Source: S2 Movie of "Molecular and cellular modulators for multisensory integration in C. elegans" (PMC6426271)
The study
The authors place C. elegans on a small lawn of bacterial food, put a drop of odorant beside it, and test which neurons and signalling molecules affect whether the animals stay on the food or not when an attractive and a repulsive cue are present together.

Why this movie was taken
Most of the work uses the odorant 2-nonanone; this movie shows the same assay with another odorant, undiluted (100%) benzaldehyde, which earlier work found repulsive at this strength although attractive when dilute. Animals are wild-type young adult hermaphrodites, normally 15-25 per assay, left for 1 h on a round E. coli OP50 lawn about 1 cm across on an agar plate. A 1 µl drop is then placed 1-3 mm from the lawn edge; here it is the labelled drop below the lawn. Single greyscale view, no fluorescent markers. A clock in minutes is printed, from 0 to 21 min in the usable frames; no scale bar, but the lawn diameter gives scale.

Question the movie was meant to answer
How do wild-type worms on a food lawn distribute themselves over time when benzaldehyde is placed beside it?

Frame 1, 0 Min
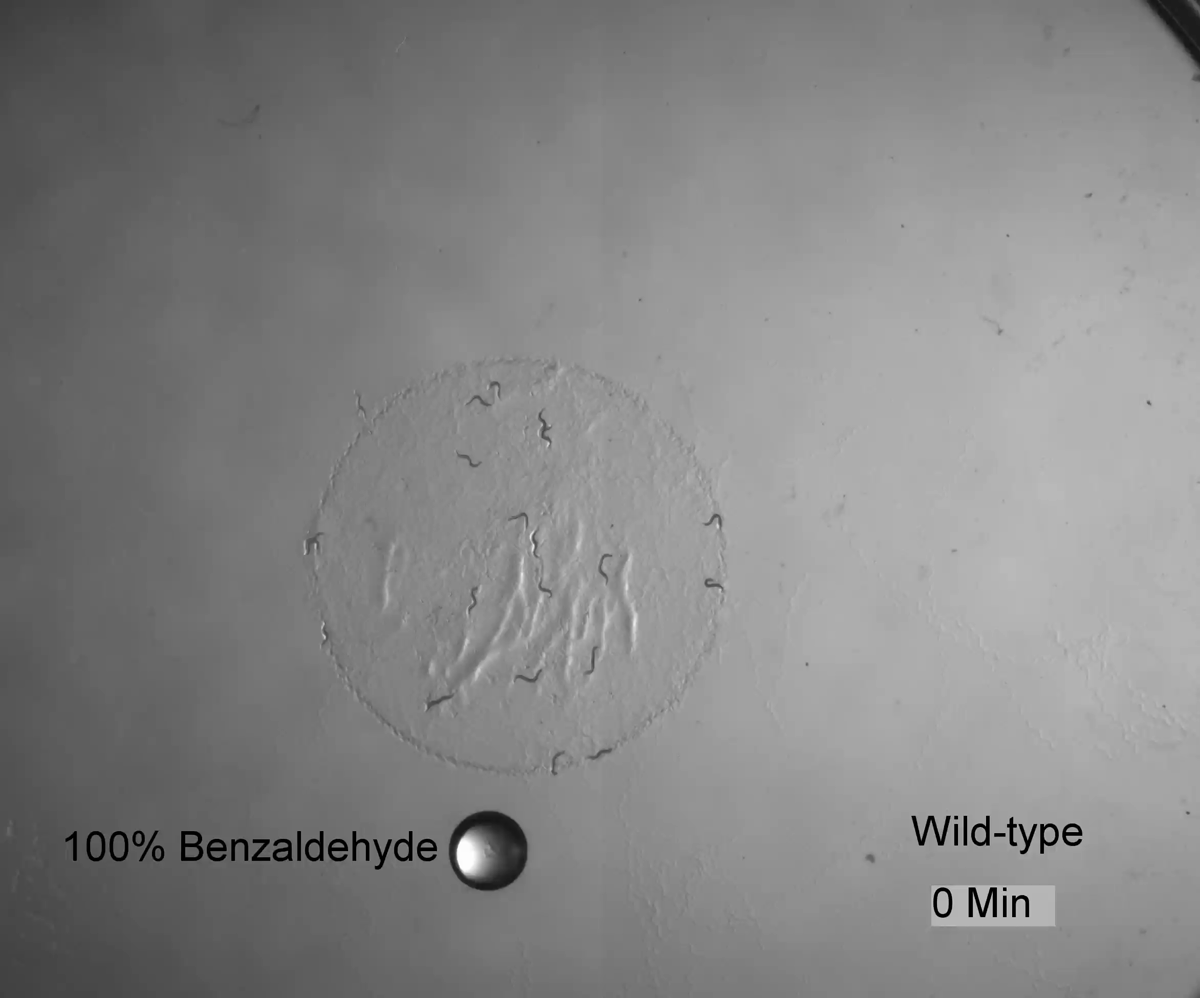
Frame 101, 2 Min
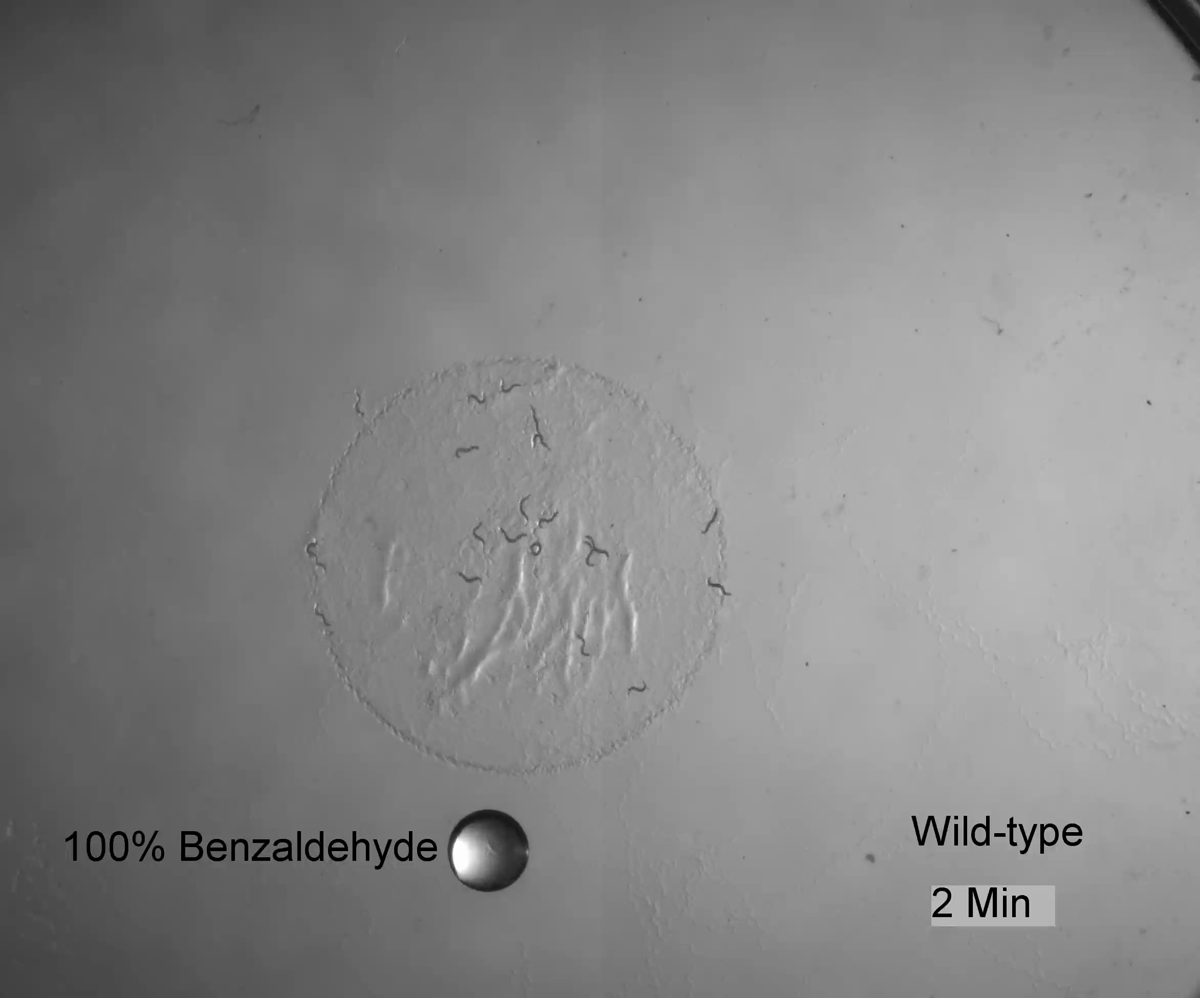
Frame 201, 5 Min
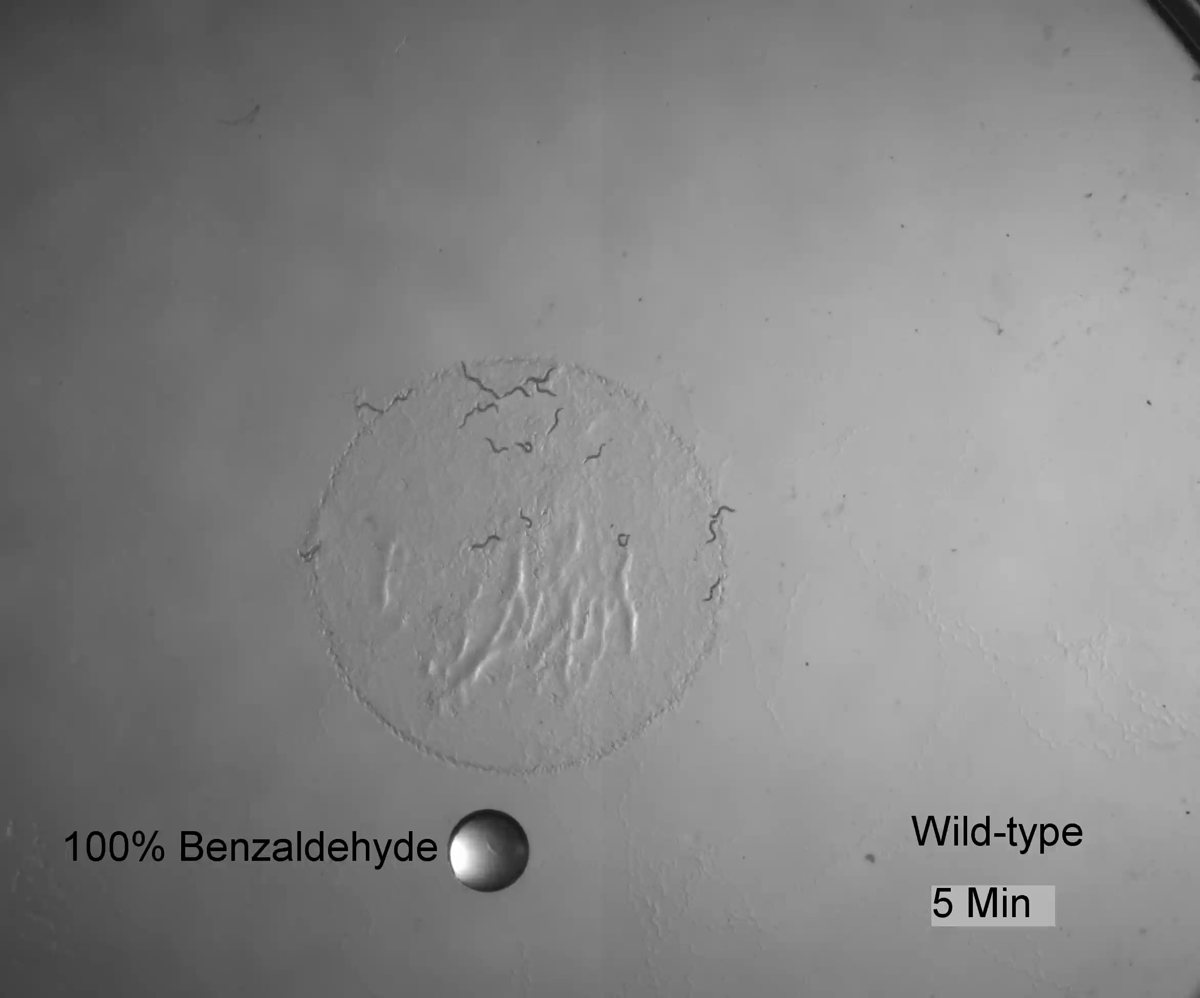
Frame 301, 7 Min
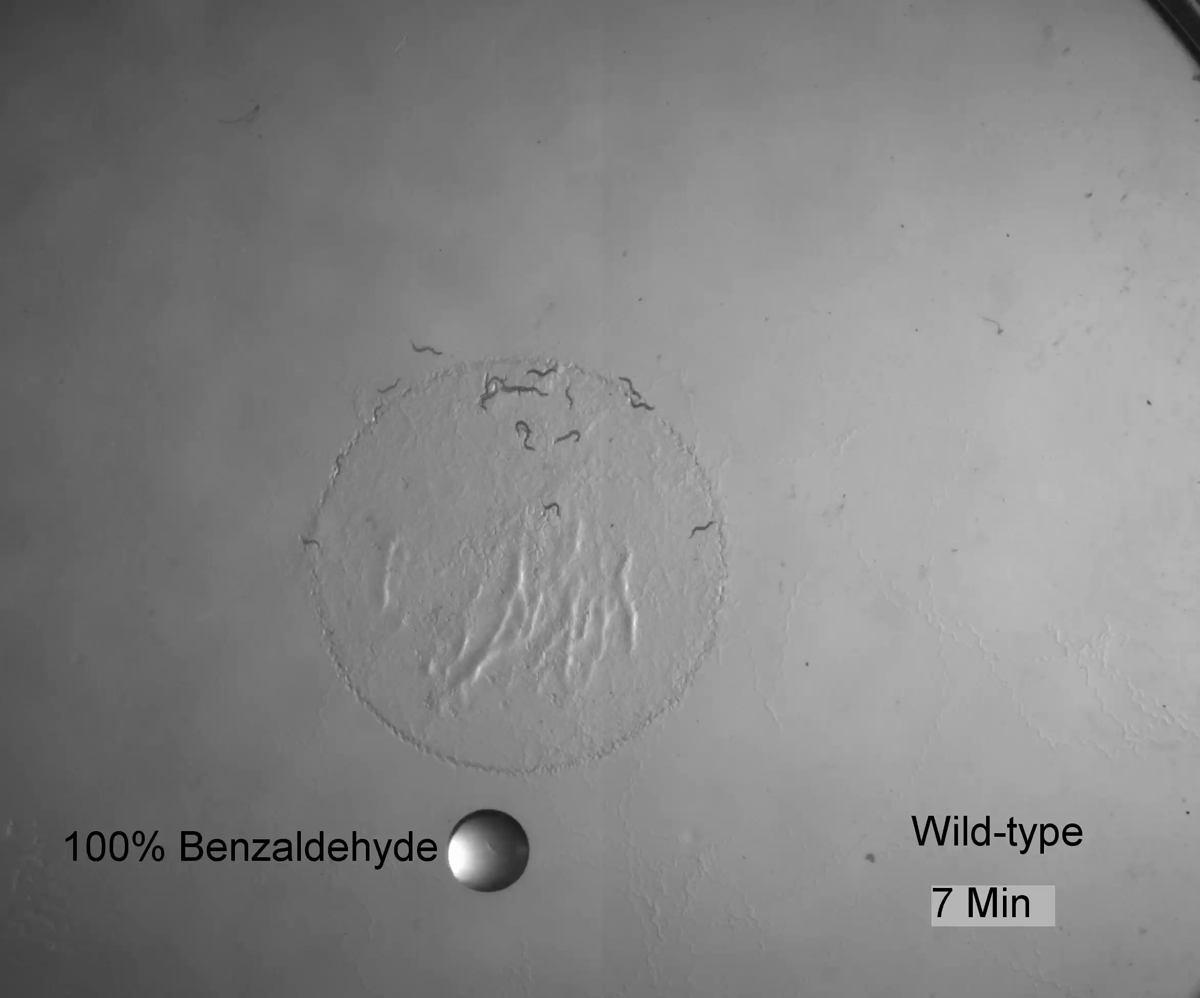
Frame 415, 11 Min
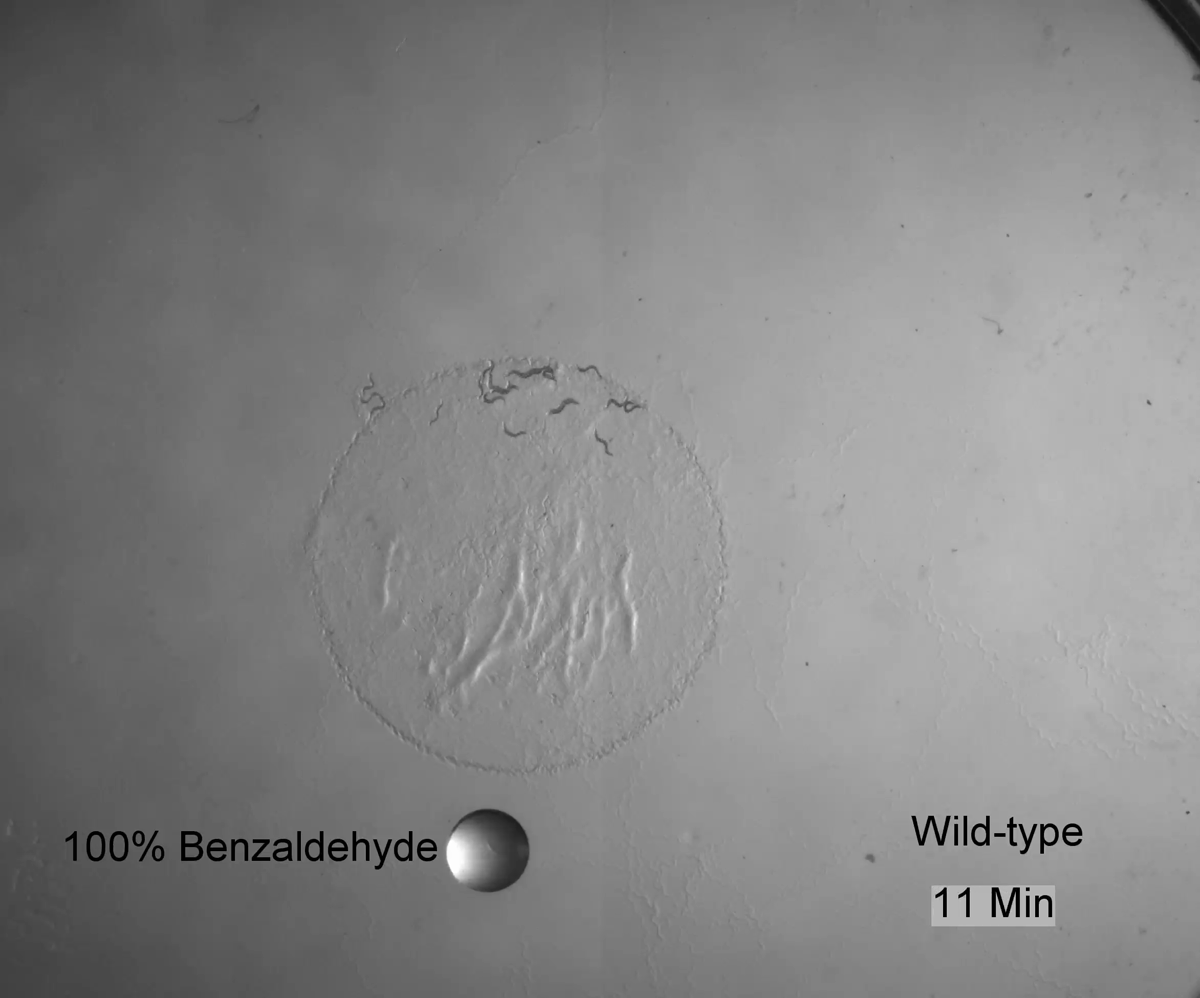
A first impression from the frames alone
A near-synchronous burst of tight coiling comes before any directed retreat. Seen: in the close-up at frame 23 (under 1 min), about six to eight of roughly a dozen worms in the central and near lawn are closed rings or tight loops. At frame 1 most are extended, with only one or two loops or hooks. Rings are still present at frame 46 and are fewer by frame 69. Animals in the far part of the close-up are extended at frame 23. Net movement away from the drop appears mainly after the first minute. Known: C. elegans reorients with reversals and omega turns when repellents rise. Inference: the first response may be turning without displacement, recruited within tens of seconds and strongest near the source, with biased runs emerging later. The notes call this period a delay, but the animals may have been responding already. A mechanical jolt from placing the drop is a serious alternative, and the sampled stills give no turn rate.

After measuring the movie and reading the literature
Worms curl up together before fleeing a repellent
In one movie, 9 of 10 closely followed worms in the middle and nearer part of their food patch curled into rings or tight loops within the same few seconds, about half a minute after filming began beside a benzaldehyde drop and before the group moved away; whether the vapour caused it was not tested.

The decisive controls are missing: no mock drop, no ablated animals, one plate, and placement of the drop is not filmed. What follows is therefore about behaviour, not cause.

The curled worms at frame 23 are real. Of ten near and central animals followed in crops, none was coiled at frames 1-7, 9 of 10 formed a ring or tight loop during frames 19-23 (29-35 s), with 7 of 10 at frame 23, and 2 then 0 at the next samples. The ten were located from the frame-23 view and scored unblinded, which favours a peak there. At least one other central animal never coiled to frame 79. Automatic scoring of all single outlines, free of that choice, confirms the rise: 4/61 to 15/49, ending at 55/1322. It supports synchrony only weakly: variance p = 0.04 and 0.085, peak size not significant.

It is not one event. Seven of the ten coil again, and outlines at frames 35-45 are as coiled as in the burst (27/85). Far animals are mostly extended at frame 23 but coil later (5/35 at frames 15-31, 12/36 at 33-49). Near and far groups differ in timing, but onset does not track distance inside either group, so the first reader's 'strongest near the source' holds for the first half minute only, and an outward wave is not supported.

Coiling came before leaving: 15 of 16 animals had moved at most about 0.3 mm away before their first ring; one roamed away first. The share of worms in the drop-facing part falls steadily only after about frame 48, reaching zero by frame 137.

The likeliest explanation is ordinary repellent-driven turning. For 2-nonanone off food, rising odour increases turning and worms choose a run after several turns, usually not fleeing in the first two minutes (PMC5441874). Similar turning is known for CO2 and 1-undecene. What is left as new is the odorant, the feeding context and the tight clustering among neighbours. That the coils are omega turns is inference.

A jolt or air change at placement is the main rival. The quiet first samples, the recurrence and the steady plate and light argue against it; the missing mock plate keeps it open. The 2-nonanone movie shows a coiling rise at 48-70 s, but its worms had already moved to the far half, so the order is not repeated.

Source Figs 1, 6 and 7 plot leaving and edge time, not posture. This is an unreported detail of a known behaviour.

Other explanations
1. Jolt, lid opening or air change at drop placement (about 15%). For: near animals are almost simultaneous, with no distance gradient inside the near group, and no mock plate exists. Against: 0 of 10 coiled at frames 1-7, about 30 s delay after filming starts, recurrence in 7 of 10, later far group, steady plate and light during the burst. Placement time before frame 1 is unknown.
2. Ordinary turning on food plus chance alignment and selection at frame 23 (about 10%). For: automatic peak size is not significant (p = 0.64), and the ten were picked from the frame-23 view. Against: automatic scoring of all single outlines rises from 4/61 to 15/49 and ends at 55/1322 (the late value is biased by overlap at the far rim).
3. Irritation or contraction by dense vapour rather than navigational turning (about 5%). For: tight rings near the source. Against: animals reopen within a few samples and later travel.

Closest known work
Nearest: PMC5441874 (opened by passages). 2-nonanone off food: odour rise increases turning, pirouettes average 5.2 turns, and animals on average do not initiate avoidance in the first 2 min. Same order, turn then run. Left as new: benzaldehyde, animals feeding on a lawn, and clustering of rings in neighbouring animals within about 6 s.
PMC8246062 (passages opened): repellent odour 1-undecene gives omega bends in 16 of 17 worms; no population time course in those passages.
PMC3115024 (passages opened): CO2 rise without food gives slowing, then a transient rise in reversals and omega turns.
PMC2729924 (passages opened): benzaldehyde avoidance through ASH; no population coiling in those passages.
PMC9375158 (passages opened): same assay with benzaldehyde; leaving counts and edge time.
PMC5030097 (abstract only): omega and delta coils.

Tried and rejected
A graded outward wave of coiling: dropped, because onset shows no distance trend inside the near group (rho 0.14, p = 0.71) or the far group (-0.49, p = 0.33), and the automatic onset trend was p = 0.17. A jolt or light step inside the filmed burst: rejected by registration and brightness. Compactness by major axis was too loose. Two call-10 crop strips were miscentred and discarded. S1 loading failed once on memory and was repeated. H's first loop is at frame 9 in my scores but was entered as 19; with 9 the rho is 0.63.

